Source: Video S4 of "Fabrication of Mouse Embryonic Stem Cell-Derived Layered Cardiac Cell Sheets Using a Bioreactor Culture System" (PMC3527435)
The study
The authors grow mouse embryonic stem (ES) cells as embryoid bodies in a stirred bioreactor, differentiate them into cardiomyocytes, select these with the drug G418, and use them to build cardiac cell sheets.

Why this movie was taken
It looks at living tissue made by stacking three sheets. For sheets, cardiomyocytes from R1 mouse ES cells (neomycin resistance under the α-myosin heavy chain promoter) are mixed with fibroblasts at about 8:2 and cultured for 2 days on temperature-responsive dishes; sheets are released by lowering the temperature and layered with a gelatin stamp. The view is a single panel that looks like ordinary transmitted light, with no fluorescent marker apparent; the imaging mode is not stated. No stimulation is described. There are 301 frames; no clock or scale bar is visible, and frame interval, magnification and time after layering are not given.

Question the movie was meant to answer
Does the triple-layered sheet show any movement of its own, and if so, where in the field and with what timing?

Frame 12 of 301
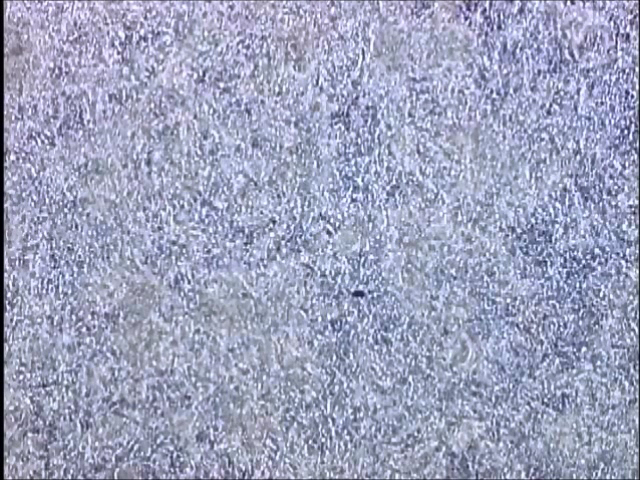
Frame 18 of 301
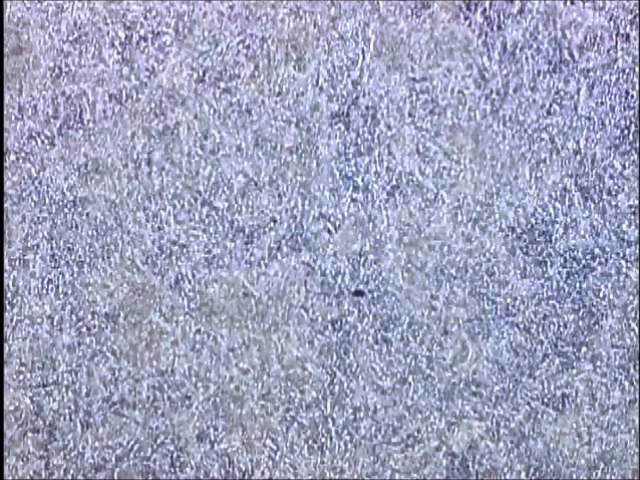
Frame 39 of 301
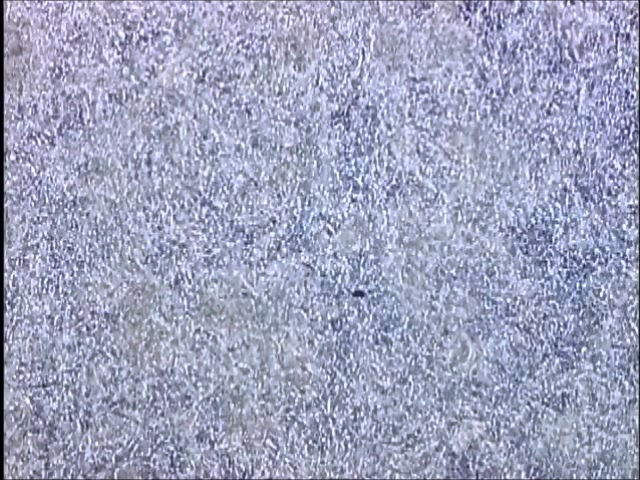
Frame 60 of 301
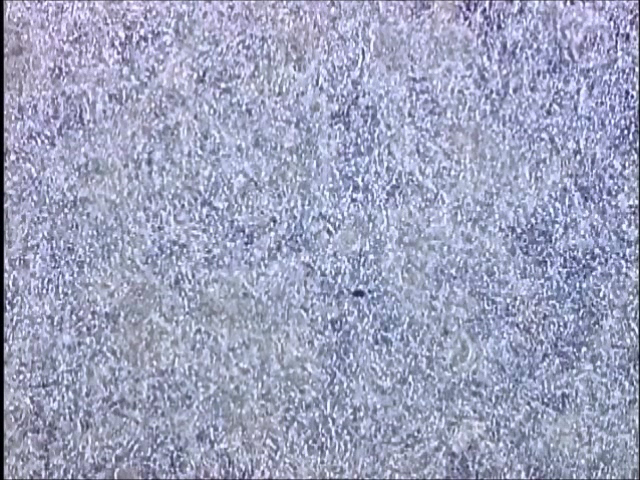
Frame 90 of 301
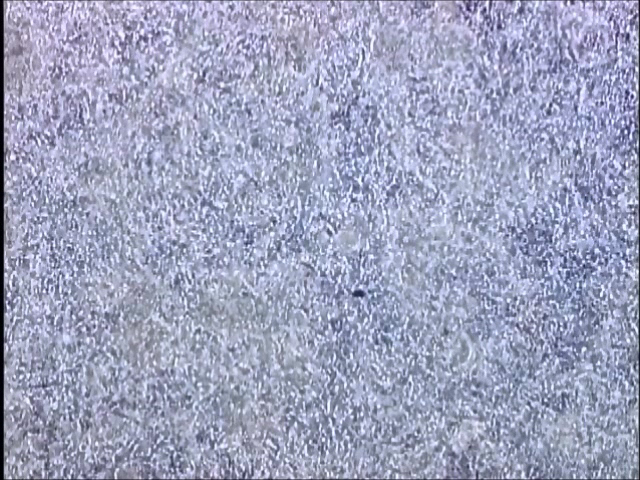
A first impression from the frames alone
Upper-group pauses tend to follow beats that the lower group answers 0-2 frames later. In the notes' onset times, five of six ordinary upper pauses follow a lower contraction within 0-2 frames after the upper beat (upper about 6, 41, 208, 239, 281; lower about 7, 42, 210, 239-240, 283). The exceptions are the pause after 98 and the long rest after 161. By my tally, 12 upper beats have such a trailing lower beat and 5 of these lead to a pause; 28 do not and 2 lead to a pause. After the long rest all three trailing beats precede a pause and no other beat does. Retrograde excitation from the lower cells could invade and reset or depress the upper pacemaker, as premature or concealed impulses do in other heart tissue. The next flank or lower beat then leads the restart in most cases, so leadership appears to swap. This mechanism is inference. Counts are small, timings are good to about a frame, and the pattern was found after the fact.

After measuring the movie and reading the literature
Heart-cell patch often pauses after neighbour's answering beat
In one film of a three-layer sheet of mouse heart cells, a beating patch skipped its next beat after 5 of 8 beats that a neighbouring patch answered at once, against 2 of 32 other beats, but so few pauses cannot show that the neighbour causes the skip.

What cannot be tested comes first. Cause needs timed stimulation or an electrical recording, and no other movie of the paper shows a layered sheet. The p values below come from the same seven pauses that suggested the idea.

The sheet does not beat as one piece. Strain maps show an upper set of contraction sites and a separate lower set. The spot beside the dark fleck that moves most is partly soft tissue pulled by both. Quiet corners show 8 to 19 times less strain.

Onsets from a fixed rule match the first reader's closely. The upper group beats 41 times, usually every 5.9 frames, with six gaps of 11.0 to 12.6 frames and one of 27.5, the same at all three upper sites. When a lower beat began 0-2 frames after an upper beat, a pause followed in 5 of 8 cases, against 2 of 32 otherwise. None of 564 time shifts of the lower beats reached five, and 0.26% of interval shuffles did; no neighbouring lag window shows the effect.

The counts against it matter. Before the long rest it is only 2 of 5 against 2 of 20 (p=0.17); afterwards 3 of 3 against 0 of 12. One pair, near 281, depends on a small contraction; without it 4 of 7 against 3 of 33. Half-frame timing errors move p from 0.0006 to 0.034. One weak lower site shows nothing. The pause after 97 has no lower beat at all. The lower group leads the restart in 4 of 7 gaps.

The mechanism remains open. If the late lower impulse simply reset the upper clock, the five gaps should be 6.5 to 7.8 frames; they are 11 to 12, near two cycles, as if one beat was dropped. Suppression of one beat, failure of a shared source, and the end of back-and-forth excitation all fit in part. Lower lags lengthen in 6 of 6 consecutive ordinary cycle pairs, which suits partial coupling but also a slightly slower free rhythm.

The paper says only that layered sheets beat vigorously; Figures 4 and 5 and S3 contain no beat timing. Freshly stacked human sheets are known to couple only intermittently, stem-cell cardiomyocytes show phase-dependent delay or triggering, fibroblast-linked networks lose and regain synchrony, and murine monolayers pause. What is left as new is a lag-specific pause in one film. I judge it probably real, a new case of a known kind, with its cause undetermined.

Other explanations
1. First reader's mechanism, a retrograde lower impulse delays or depresses the upper pacemaker: about 20%. For: order, timing, lag specificity. Against: plain resetting predicts gaps of 6.6, 6.6, 7.8, 6.5, 7.0 frames in the five pauses; observed 12.0, 11.8, 11.3, 11.2, 10.9-11.0, so it must suppress a whole beat; 3 of 8 trailing beats have no effect; the pause at 97.3 needs no lower beat.
2. Intermittent exit block or a failing shared or hidden source, with close pairs only marking that state: about 25%. For: gaps near twice the local interval (predicted 11.5, 11.6, 12.8, 12.2, 12.2), the pause at 97.3, the shared rest at 162-186. Against: later gaps are 1.0-1.5 frames shorter than two cycles; no hidden site seen.
3. Reciprocal (echo) excitation that ends when both groups fire together: about 15%. For: lower beats often precede upper beats by 2-4 frames; restarts led by lower in 4 of 7. Against: upper beats keep the same interval without lower beats (17.4-40.5, 86.2-97.3).
4. Chance plus post hoc selection: about 25%. For: few events, weak first half, threshold and site dependence. Against: shift and shuffle tests.
5. Codec or towing artefact: about 5%. For: codec-like steps (139, 181) and towed tissue. Against: lower convergence is distinct in strain maps, quiet areas are 8-19 times calmer.
The remaining 10% is coupling of another kind, such as mechanical; not tested.

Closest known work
PMC5343287 (opened), nearest in preparation: stacked human iPS cardiac sheets just after layering beat synchronously only occasionally, and lower-sheet beats reached the upper sheets 'occasionally, but not always'; synchrony within 45-60 min. Same: intermittent coupling in fresh stacks. Differs: layers seen in cross-section, not groups within a field; no pauses tied to lag in the passages read.
PMC12900431 (opened), nearest in mechanism: human iPSC-cardiomyocyte phase response curves and modulated parasystole with conduction delay. Same: timing decides delay, trigger or block. Differs: imposed stimuli, spheroids and patient records.
PMC3123623 (opened): two cardiomyocyte networks linked by fibroblasts lose and regain synchrony. Differs: no pause after near-simultaneous beats in the passages read.
PMC9541716 (opened): murine monolayers with irregular intervals, occasional long pauses and shifting activation patterns. Differs: no relation to a second group.
PMC5668641 (opened): layered rat sheets seemed synchronous.
PMC4452796 (search only).
Left as new: only the association of a two-cycle pause with a 0-2 frame trailing beat of a second group in a stacked ES-cell sheet, in one film.

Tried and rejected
Whole-frame difference: groups mixed. Pixel ICA: crosstalk and codec drift. Displacement alone: fleck area towed both ways. Plain resetting: gaps far too short. Mean-interval test: not significant, the 27.5-frame rest dominates. Lag comparison among intervals with a lower beat: p=0.016, but 0.09 with the long rest. Weak site (300,310): no association. Wenckebach-like lag lengthening (6 of 6 pairs) does not separate coupling from a slower independent rhythm. Seconds per frame: S2 has a clock, S4 has none.

